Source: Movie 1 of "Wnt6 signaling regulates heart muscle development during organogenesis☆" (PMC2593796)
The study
The authors inject Xenopus embryos with antisense morpholino oligonucleotides designed to block translation of Wnt6, or with a non-specific control morpholino, and compare the embryos' morphology, behaviour, heart and gene expression as they develop. They also overexpress Wnt6 and manipulate its downstream pathway.

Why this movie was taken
It is the control in a set of three movies comparing how injected embryos behave when given a physical stimulus; the other two show embryos injected with two different Wnt6 morpholinos. Here all embryos received the Control morpholino and are at stage 42. Several whole animals lie in a dish, seen at low magnification in a single view. There is no fluorescent marker or stain; the colours are the animals' natural appearance. The paper does not describe the tool used for the stimulus, and gives no frame interval, playback speed or scale bar for this movie. The morpholino dose for this movie is also not stated.

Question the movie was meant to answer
How, if at all, do control-injected embryos at this stage behave when physically stimulated?

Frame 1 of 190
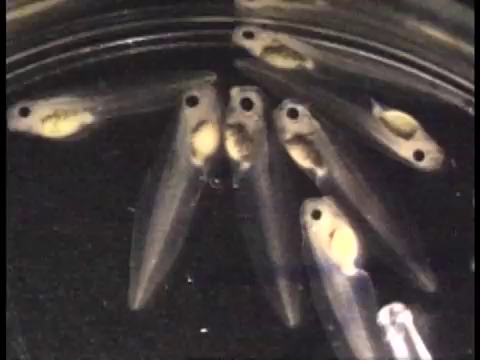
These are seven stage 42 Xenopus tadpoles, and the experiment asks whether their escape circuit works from skin to muscle. At this age, other work shows, touch on the body or tail excites sensory neurons with free endings in the skin, chiefly Rohon-Beard cells, while the trigeminal nerve serves the head. Hindbrain and spinal interneurons then drive motor neurons on one side and inhibit the other, so the segmented tail muscle bends the body and then alternates left and right to swim. A response therefore needs working skin endings, central circuits, neuromuscular synapses and muscle. Because the control morpholino should leave Wnt6 intact, these animals set the baseline and also test whether injection itself harms behaviour.

Anatomically, they look equipped to respond: each visible eye is darkly pigmented, the belly holds a pale, yolk-rich gut that still feeds the animal, and the long tail has a muscular axis between thin, transparent fins. I see no obvious swelling or bent axis, although heart function cannot be judged here. The tadpoles lie on their sides with straight tails, a posture consistent with rest between swimming bouts. A bright, blunt tip, presumably the stimulating tool, sits beside the tail of the nearest animal, but contact is not evident, and one frame cannot show whether anything is moving.

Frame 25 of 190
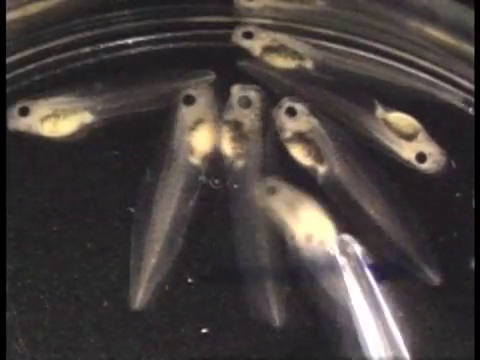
The prodded tadpole tolerates the first nudges, then moves abruptly, and this could be the start of an escape. As the tool crosses its tail, the whole body jolts in a single step: the head and trunk blur and settle slightly forward, and the tail slips to the far side of the tip. The tip was pressing forward at that moment, so a push probably accounts for most of this, although a single brief muscle flick cannot be excluded. The animal then lies quiet while the tip crosses back and comes to rest by the vent and tail base. Only at the end does the trunk lurch ahead and turn, its head and eye blurred by speed.

If active, this is probably touch-sensitive skin neurons finally driving the spinal swimming circuit past threshold. But the tip moves the same way while against the body, so a push could explain much of it, and no muscular tail bend or left-right beat is resolved yet.

The neighbour just ahead also blurs, its tail displaced, perhaps from being bumped, from water flow or from its own reflex. The more distant tadpoles stay essentially still, so the disturbance is local so far.

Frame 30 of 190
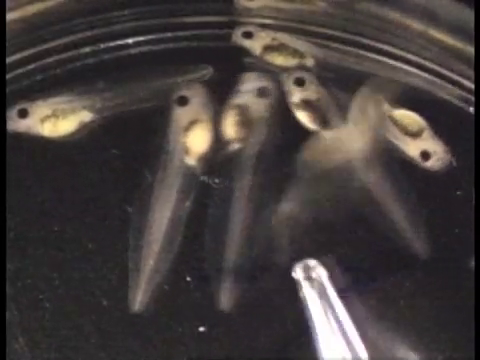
The prodded tadpole is now escaping under its own power. With the tip still at its tail base, the trunk turns and then appears to curl into a tight bend, with the tail swept around. The animal then shoots headfirst away, between its neighbours, while the tip falls back. That settles the earlier doubt: a push cannot carry a body that has left the tool.

The strong bend probably reflects segmental muscle contracting along one side while crossed inhibition silences the other. In younger Xenopus tadpoles, brief touch starts swimming, whereas sustained pressure can evoke stronger struggling bends; either could apply here. The blurred, sinuous body is consistent with left-right beating, but successive beats are too fast to separate.

So skin sensation, central circuit, neuromuscular transmission and muscle work in this control animal. Two neighbours shift in its path, probably bumped or carried by its wake; the outer animals stay put.

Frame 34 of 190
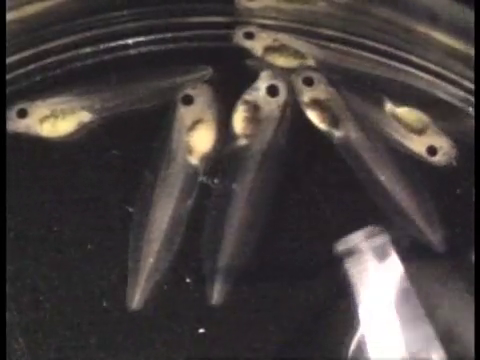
The prodded tadpole keeps swimming after the stimulus has gone: still blurred by speed, it passes over the tail base of its outward-facing neighbour, just behind that animal's gut, reaches the dish wall and leaves view along it within a few frames. Six animals remain. This sustained forward travel favours swimming over struggling once the first bend was over. In younger Xenopus tadpoles, excitatory hindbrain and spinal interneurons re-excite one another, so a brief touch can start a bout that outlasts it; the same mechanism probably drives this escape. How long the bout lasts, and whether the wall ends it, cannot be seen here.

The two neighbours in its path end slightly reoriented but settle almost at once, with straight tails and no swimming of their own. That supports passive displacement by contact or wake, probably too weak or brief to bring their own circuits to threshold. The tool now approaches the tail tip of one of them, but contact is not evident and this animal has not responded.

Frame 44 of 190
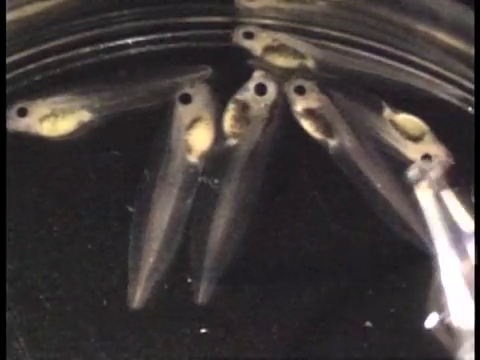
No tadpole escapes in this interval, so the stimulus has not yet recruited another swimming circuit. The tool overlaps one tail tip and moves on; that tail stays straight, though the tip may have passed above the skin without touching it. The tool then reaches the head of the outer tadpole near the wall and ends at the edge of its eye. Any contact there would test a different input: the trigeminal nerve, which serves head skin, rather than the Rohon-Beard cells of trunk and tail.

So far this animal shows no bend or tail beat, only a slight shift. The contact may be too light or too recent. In younger tadpoles, pressure on the head or cement gland can also stop swimming through inhibitory hindbrain neurons, but nothing here shows that at work. Like the first animal, which tolerated early nudges, this one may simply be below threshold.

The two central neighbours drift slightly with straight bodies, probably carried by water the tool stirs.

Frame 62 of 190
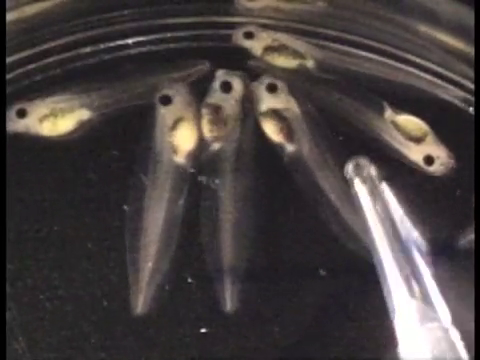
No tadpole starts an escape here, even though the tool clearly disturbs three of them. The outer animal whose head was under the tip stays in place with its body unbent after the tip leaves, so there was no delayed swim. Any trigeminal input was probably below threshold, or the transparent tip passed over the head without pressing on it.

The tool then comes to lie along the tail of the next tadpole, which at first stays still, then shifts sideways with its tail only gently curved. The middle animal pivots nearly rigidly, head one way and tail the other, as expected if its neighbour pushes near its head; the third shifts slightly last. This order suggests a push passed from body to body, perhaps helped by water flow. A brief muscle flick in the blurred middle animal cannot be excluded, but no sustained left-right beating follows.

The first animal also took early nudges without swimming, so this silence does not show a defective circuit.

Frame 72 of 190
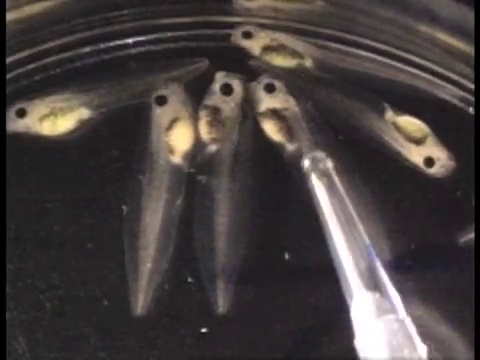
The stimulated tadpole has still not fired an escape, although the tool now reaches the region from which the first animal launched. The tip withdraws slightly toward the outer neighbour, then swings back across the tail and settles over the tail base, just behind the vent. The trunk stays straight and its head barely moves, so no one-sided muscle contraction is evident. The tail is largely hidden, but a faint band now shows on the far side of the shaft, probably fin; if so, the tool crossed above the tail rather than sweeping it aside, and may have barely deformed the skin.

Rohon-Beard endings in that skin would then have received little input, leaving the spinal circuit below threshold. The first animal also lay quiet with the tip at this site before bolting, so a delayed response remains possible. The middle neighbour's tail drifts slightly without beating, probably in stirred water; the others remain at rest.

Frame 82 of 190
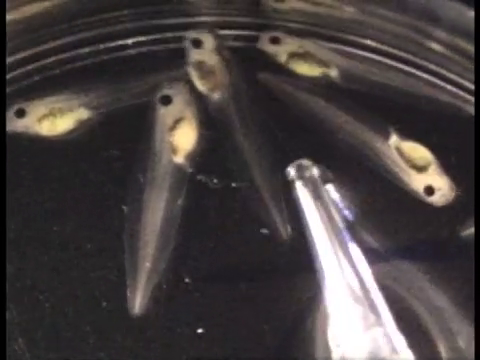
The second tested tadpole has now escaped, so the delayed response left open last time did occur. It launches headfirst while the tip at its tail base hardly moves, ruling out a push. Its tail swings clear beside the shaft, so the tool had not pinned it. The animal passes over the wall neighbour, turns and blurs along the wall out of view, and five tadpoles remain. In younger tadpoles the wait before swimming reflects excitation building up in hindbrain neurons, because the skin neurons themselves fire too briefly (PMC6292811); a similar build-up, or one last firmer touch, probably crossed threshold here and started self-sustaining swimming. The beats themselves are too fast to resolve.

Three neighbours are displaced as it goes by. The outward-facing animal, whose tail it crosses, blurs and pivots its head away from the wall, then lies straight. The middle neighbour, judged by position and gut pattern, moves forward to the wall and rolls, its tail fin now nearly edge-on; it may have been swept along or given a brief kick of its own, but it settles without further swimming. The wall animal slides tailward, opposite to swimming, so that shift was probably passive. Two controls have now escaped after stimulation at the tail base.

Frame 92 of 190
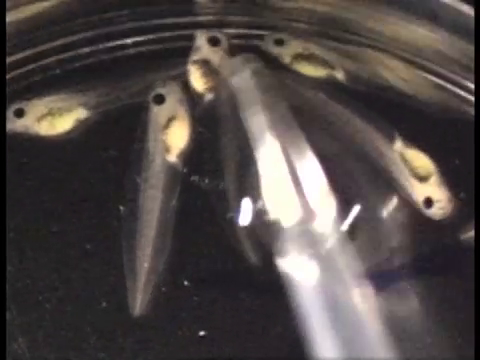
A tadpole already swimming comes back through the group: a blurred, elongated body enters along the wall, travels headlong past the middle animal's head and over the wall neighbour, and is heading out along that neighbour's tail by the end. It covers roughly a fifth of a body length per frame with no tool near it, so a spinal circuit is keeping up its own rhythm long after its trigger. It must be one of the two earlier escapers, either the first after a lap of the dish or the second after turning back; which one cannot be told.

No new escape starts. The five resting tadpoles stay in place even with a swimmer passing, so its wake did not visibly bring their circuits to threshold. As the tool pushes in, the middle animal at the wall pivots rather than swims: its tail swings away from the advancing shaft while its head turns the opposite way, and its gut profile changes as the trunk rolls. The turn builds gradually alongside the tool, without a tight one-sided bend or beating, so the push or displaced water, including the swimmer's wake, probably drives it.

The tip ends beside this animal's trunk, close to the head, where touch could excite trigeminal or Rohon-Beard endings, but contact is not clear. The tool also overlaps the tail of the outward-facing neighbour, which shifts slightly with its body straight.

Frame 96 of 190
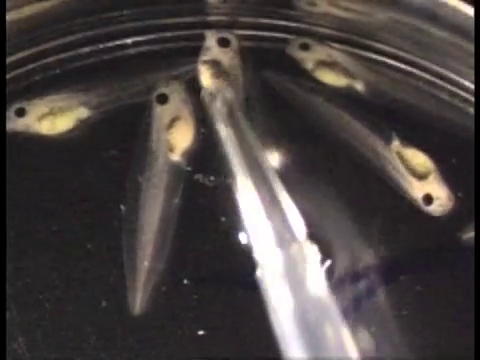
The middle tadpole has not yet fired an escape, but the tool now reaches the site from which both earlier animals launched. The tip slides back from beside its trunk to lie over the vent and tail base, where Rohon-Beard endings would report any pressure. The animal stays against the wall; its head shifts only slightly, and its gut profile changes as the trunk rolls a little further. These changes follow the tip step by step, without a sudden one-sided bend, so they look like passive displacement. Its tail is hidden by the shaft, however, so a small flick there would go unseen.

The returning swimmer leaves view along the wall in these frames, still moving fast, so its bout has not ended within sight. Just behind it, the wall neighbour slides tailward by roughly a tenth of a body length, the same way the swimmer went, opposite to its own swimming direction and without a visible beat. The swimmer's wake, or water pushed by the tool, probably carried it; even so close a pass did not start its own circuit. The outward-facing tadpole's tail reappears straight once the tool leaves, so that overlap evoked no swimming.

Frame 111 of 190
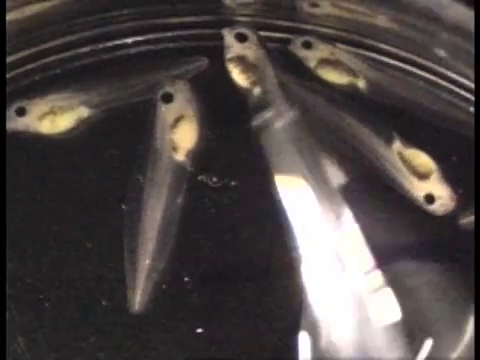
The middle tadpole still has not escaped, despite repeated work around its tail base. The tip backs off the vent and moves down beside the tail, then returns across it. Meanwhile the animal slides sideways along the wall and its gut profile changes again, consistent with the trunk rolling. Most of this shift comes in small steps as the tool moves, with no headfirst burst or tight bend, so pushing or stirred water probably drives it.

The tail briefly comes clear of the shaft, extended and only gently curved, so no strong one-sided contraction is evident at that moment; a quick flick under the shaft could still be missed. Its Rohon-Beard input probably remains below threshold, but the tip ends over the tail again, and both escapers also launched only after an initial quiet period.

The inner neighbour's head drifts slightly while its tail stays straight, and the wall neighbour's earlier slide has stopped without any beating, which supports passive displacement there.

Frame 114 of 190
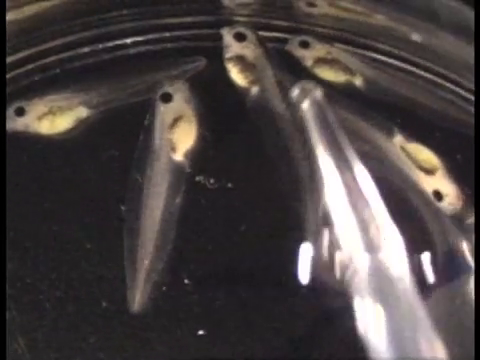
The middle tadpole has not fired an escape by the time the tool leaves it. The tip lifts off its tail base in the last two steps of this interval, exposing the tail extended and only gently curved while the head and trunk stay against the wall. No strong contraction was being hidden beneath the shaft at that moment, and its spinal circuit probably stayed below threshold, although how firmly the tool pressed is unknown.

The tool now crosses the tail of the outward-facing neighbour, so any new skin input probably comes from that animal's Rohon-Beard endings. Its head and trunk swing slightly as the shaft arrives, without a tight bend or forward burst. That timing favours a push on the tail or stirred water, but a weak first contraction could look similar at this stage. The wall neighbour shifts only slightly, and the two animals farther away stay at rest, so the disturbance remains local.

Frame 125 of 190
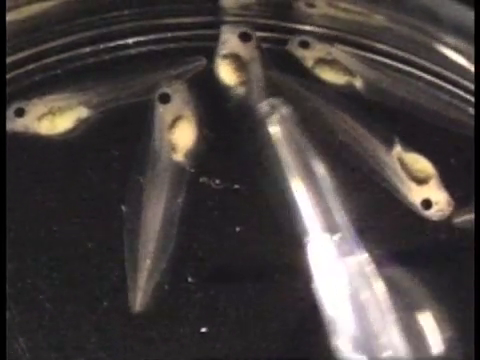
The middle tadpole is being stimulated again at its tail base, but its escape circuit still has not visibly fired. The tip moves from the outward-facing neighbour's tail back to the middle animal, ending just behind its vent. As it closes in, the trunk shifts away and the head pivots the other way in small steps that follow the tool. This looks like a push rather than muscle, since no tight bend or forward burst appears, although the shaft covers most of the tail. Fresh Rohon-Beard input is likely, but probably still below threshold.

Early in this interval the tip also lies against the lower edge of the wall neighbour's belly for a few frames, and that animal does not bend or swim; contact there is possible but not certain.

The outward-facing tadpole's tail comes clear and is straight, and its body drifts gradually without beating. That weakens the idea that its earlier swing was a first contraction, and favours displacement by the tool or stirred water; refraction near the shaft may exaggerate the shift. The other two animals stay at rest or nearly so, so the disturbance remains local.

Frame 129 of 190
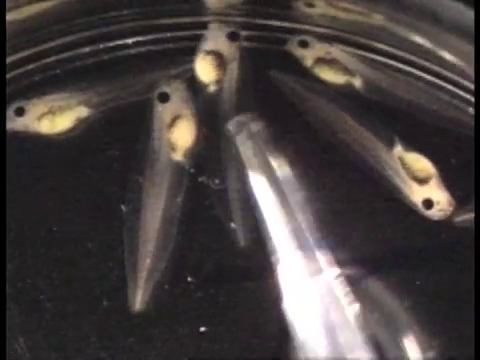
The middle tadpole probably gives its first brief muscular response, a single tail flick that does not grow into an escape. Its tail whips out from alongside the shaft, blurred by speed, and its trunk shifts away from the tool while the tip barely moves, so a continuing push explains this poorly. A bent tail springing back as the tool eased off remains possible, since only one blurred position is caught.

The tail then lies sharp, gently curved and nearly edge-on, showing that the animal has rolled. No further beats follow, so the spinal circuit may have fired one short contraction without the mutual re-excitation thought to sustain swimming. The wall also blocks the head, which could limit forward travel, but would not by itself stop the tail beating.

The tool follows and ends over or against the tail, behind its base, with no new response yet. The other four stay essentially at rest, so stirred water alone is an unlikely cause of the flick.

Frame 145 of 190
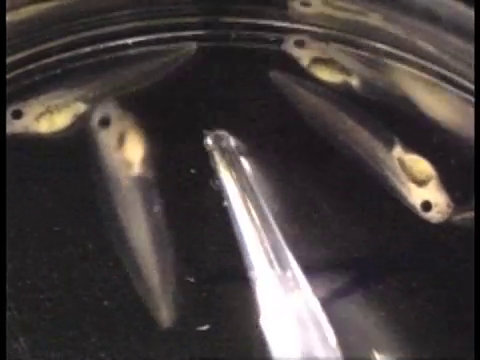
The middle tadpole has now escaped, so its long silence was not a failed reflex. It first lies still at the wall with the tip beside its tail. The tail then swings away from the tool in one abrupt step while the tip is almost still, either a second weak flick or the release of a bent tail, and the animal pauses there. The head and trunk next blur into a compact, turned shape, and the body launches along the wall, curving over the wall neighbour and then along its tail, still blurred. The tool creeps only slightly during that burst, so muscle contraction must explain it. Because the body can be followed from its resting place to the wall, this swimmer is the middle animal itself. This supports reading the earlier flick as a weak muscular response that preceded a full escape once excitation reached threshold.

The inner neighbour blurs at the same moment and ends shifted and pivoted toward the outer animal, probably knocked or carried by wake; its own brief flick cannot be excluded. The outward-facing tadpole stays at rest. Three controls have now escaped after tail stimulation.

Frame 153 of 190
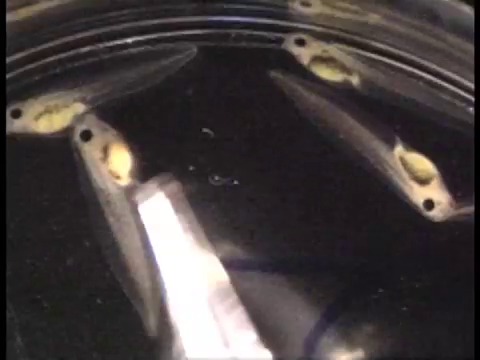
The third escaper keeps swimming beyond the stimulus: its blurred body clears the wall neighbour's tail and leaves view along the wall almost at once. Its spinal circuit therefore sustained a bout after contact had ended, as in the first two escapes. Four tadpoles remain.

The inner neighbour is now the target, but it has not visibly fired. As the tool sweeps toward it, this animal drifts sideways and slightly tailward with its body straight, bringing its head against the outer animal's belly. The drift begins while a gap is still visible and grows as the tip closes in, so displaced water probably drives it, perhaps with a final push. Backward drift without beating is not an escape.

The tip ends next to the vent and tail base, where Rohon-Beard endings could detect pressure, but contact has only just become possible. The wall neighbour and outward-facing tadpole stay at rest even after the swimmer's passage, so wake alone did not recruit their circuits.

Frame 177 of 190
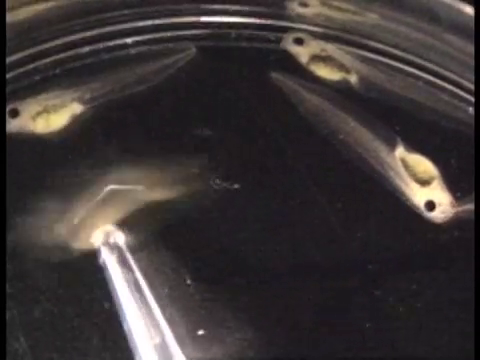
The inner neighbour, the fourth animal targeted, now fires a strong response of its own. It first tolerates the tip beside and then over its tail just behind the vent, drifting only slightly with its body straight. Within the last few frames it abruptly leaves its place against the outer animal's belly and becomes a blurred, bent body lying crosswise around the tip. The tool hardly moves during that burst, so a push explains it poorly. Segmental muscle probably contracted hard along one side, once Rohon-Beard input from the tail skin brought the spinal circuit to threshold.

With its head previously blocked by its neighbour, a sharp turn would free it to swim. Neither the head's direction nor successive beats can be resolved, however, and it has not yet cleared the tool, so sustained swimming remains to be shown.

The other three stay at rest, including the outer animal it was touching, so this abrupt departure did not visibly recruit their circuits.

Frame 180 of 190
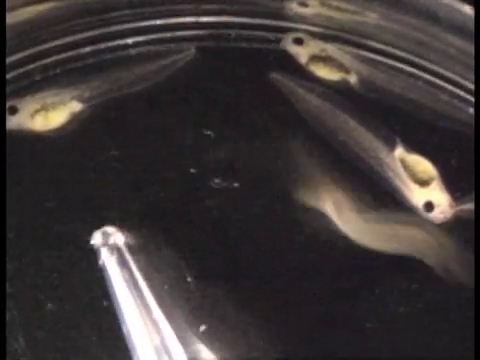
The fourth targeted tadpole is now swimming freely, which settles whether its strong bend would become an escape. It clears a tip that stays still and crosses to the far side of the outward-facing animal's head within a couple of frames, so its own muscle drives it. Its head had been against the outer animal's belly, yet it travels the opposite way with its fainter, tail-like end trailing. The bend therefore probably turned it nearly around, away from the obstruction.

The blurred body now curves in opposite directions along its length. This fits swimming, in which, as known from younger Xenopus tadpoles, motor neurons fire slightly later toward the tail, so each bend travels backward and pushes against the water. Blur could also merge successive beats, so the wave itself is not resolved.

The outward-facing tadpole stays straight despite the close pass, again suggesting that wake alone is a weak stimulus. Four controls have now escaped after tail stimulation.

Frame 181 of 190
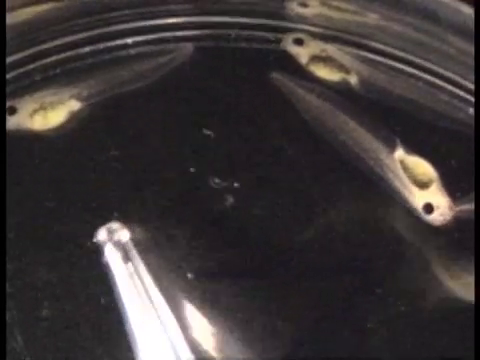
The fourth escaper carries on swimming headfirst without further contact, so its spinal circuit is sustaining a bout that has outlasted the stimulus. In one frame it advances roughly half a body length or more, and most of its trunk has already passed out of view beyond the outward-facing animal's head. A yellowish blur, probably the yolk-rich gut, now lies at the edge of view with a faint, tapering tail behind it. This strengthens the earlier reading that the tail was trailing and that the first bend had turned the animal away from its blocked position.

The visible part is gently curved, consistent with continued tail beating, but one blurred position cannot show a beat or its frequency. A short glide on momentum is possible, though so large an advance favours continued thrust.

The outward-facing tadpole stays straight, and the other two remain at rest, so the close pass has not visibly recruited another swimming circuit.

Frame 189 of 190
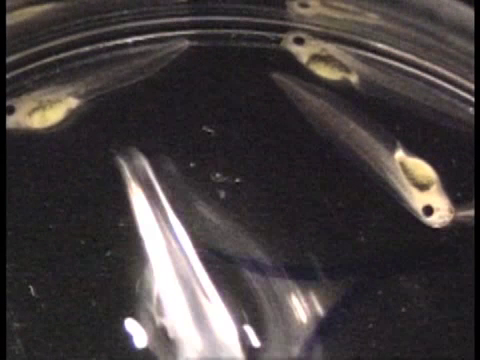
The fourth escaper has left view by the next frame, so what ends its bout cannot be seen. The other three tadpoles stay at rest, and no further circuit crosses threshold. The tail tip of the outer tadpole shifts slightly without a beat, which fits passive drift. The tool advances into open water and its tip blurs, probably because it is being raised out of focus, without reaching any animal's skin; the lack of a response here says nothing about their reflexes.

Across the movie, four of seven controls escaped, each after stimulation around the tail base and often after tolerating earlier nudges, and one escaper was seen swimming back through the group. Spontaneous swimming is rare in Xenopus at about this stage (PMC4808108), so four launches from the tip are most probably responses to it. Their skin-to-muscle pathway can therefore work after control injection. The remaining three are inconclusive rather than unresponsive: the outer tadpole was never reached by the tool, the wall animal perhaps only at its belly, and the outward-facing one had uncertain contact at its head and tail. This gives the baseline for the Wnt6 morpholino movies, but cannot itself show what Wnt6 does.

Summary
These stage 42 tadpoles rest until skin input triggers swimming. From other work, Rohon-Beard endings in trunk and tail skin excite hindbrain and spinal circuits, whose alternating motor output bends the segmented tail muscle. Times are frame numbers because no frame interval is given. Seven animals lay on their sides, mostly straight and still. The first tolerated nudges at its tail, then bent tightly and shot away (frames 25–34). The second launched from a nearly still tip just after frame 72 and left along the wall by about frame 79. A swimmer, one of these two, came back past the group along the wall at frames 83–95. The third was repeatedly disturbed from about frame 89, probably flicked its tail at frame 126, and launched along the wall at frames 141–145. The fourth bent strongly by frame 177 and swam clear by frames 180–181. Neighbours mostly drifted or pivoted without sustained swimming, probably pushed or carried by water. Three animals remained at frame 189.

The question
Control-injected tadpoles can respond to physical stimulation by swimming rapidly away. Four of seven did so, each after the tool worked around the tail base, often after an initial quiet period. The clearest evidence is in frames 25–34, 72–79, 141–146 and 175–181, where bodies bend or travel while the tip hardly moves or is left behind. Chance is an unlikely explanation, since spontaneous swimming is rare at about this stage (PMC4808108). Bouts can outlast the touch: the returning swimmer was still moving at frame 95, at least 20 frames after either possible launch. No bout was seen to end. The movie answers the question clearly in kind but only partly in degree. Contact, force and latency are unmeasured, individual beats are blurred, and of the other three animals one was never reached by the tool and two were not clearly touched. It provides a baseline for the morpholino movies but cannot by itself show what Wnt6 does.

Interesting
First, escape often followed tolerated nudges, and one animal probably flicked once before escaping (frames 89–145). In younger tadpoles, excitation builds up in hindbrain neurons for nearly a second after a brief touch, while the skin neurons fire only briefly (PMC6292811). Repeated touches might sum there, with weak drive giving a flick and stronger drive a bout. I am moderately confident of the delay, less so of the mechanism, since contact may simply have become firmer. Calibrated touches with high-speed video and motor nerve recordings would test this.

Second, close passes by swimmers did not visibly recruit resting neighbours (frames 83–95, 143–153 and 177–189), although the wall animal was carried along behind one. In newly hatched tadpoles, strong suction near the head does start swimming through the lateral line (PMC8794055), so a wake may be too weak or too brief. My confidence is low to moderate, because brief flicks could be missed. Controlled water jets, with and without lateral-line ablation, would test it.

Third, the fourth animal, its head against a neighbour, apparently turned nearly around before swimming (frames 175–181). Head contact might bias turning, or the touched side might set it. My confidence is low from one blurred event. Touching one side with and without a head barrier would separate these.

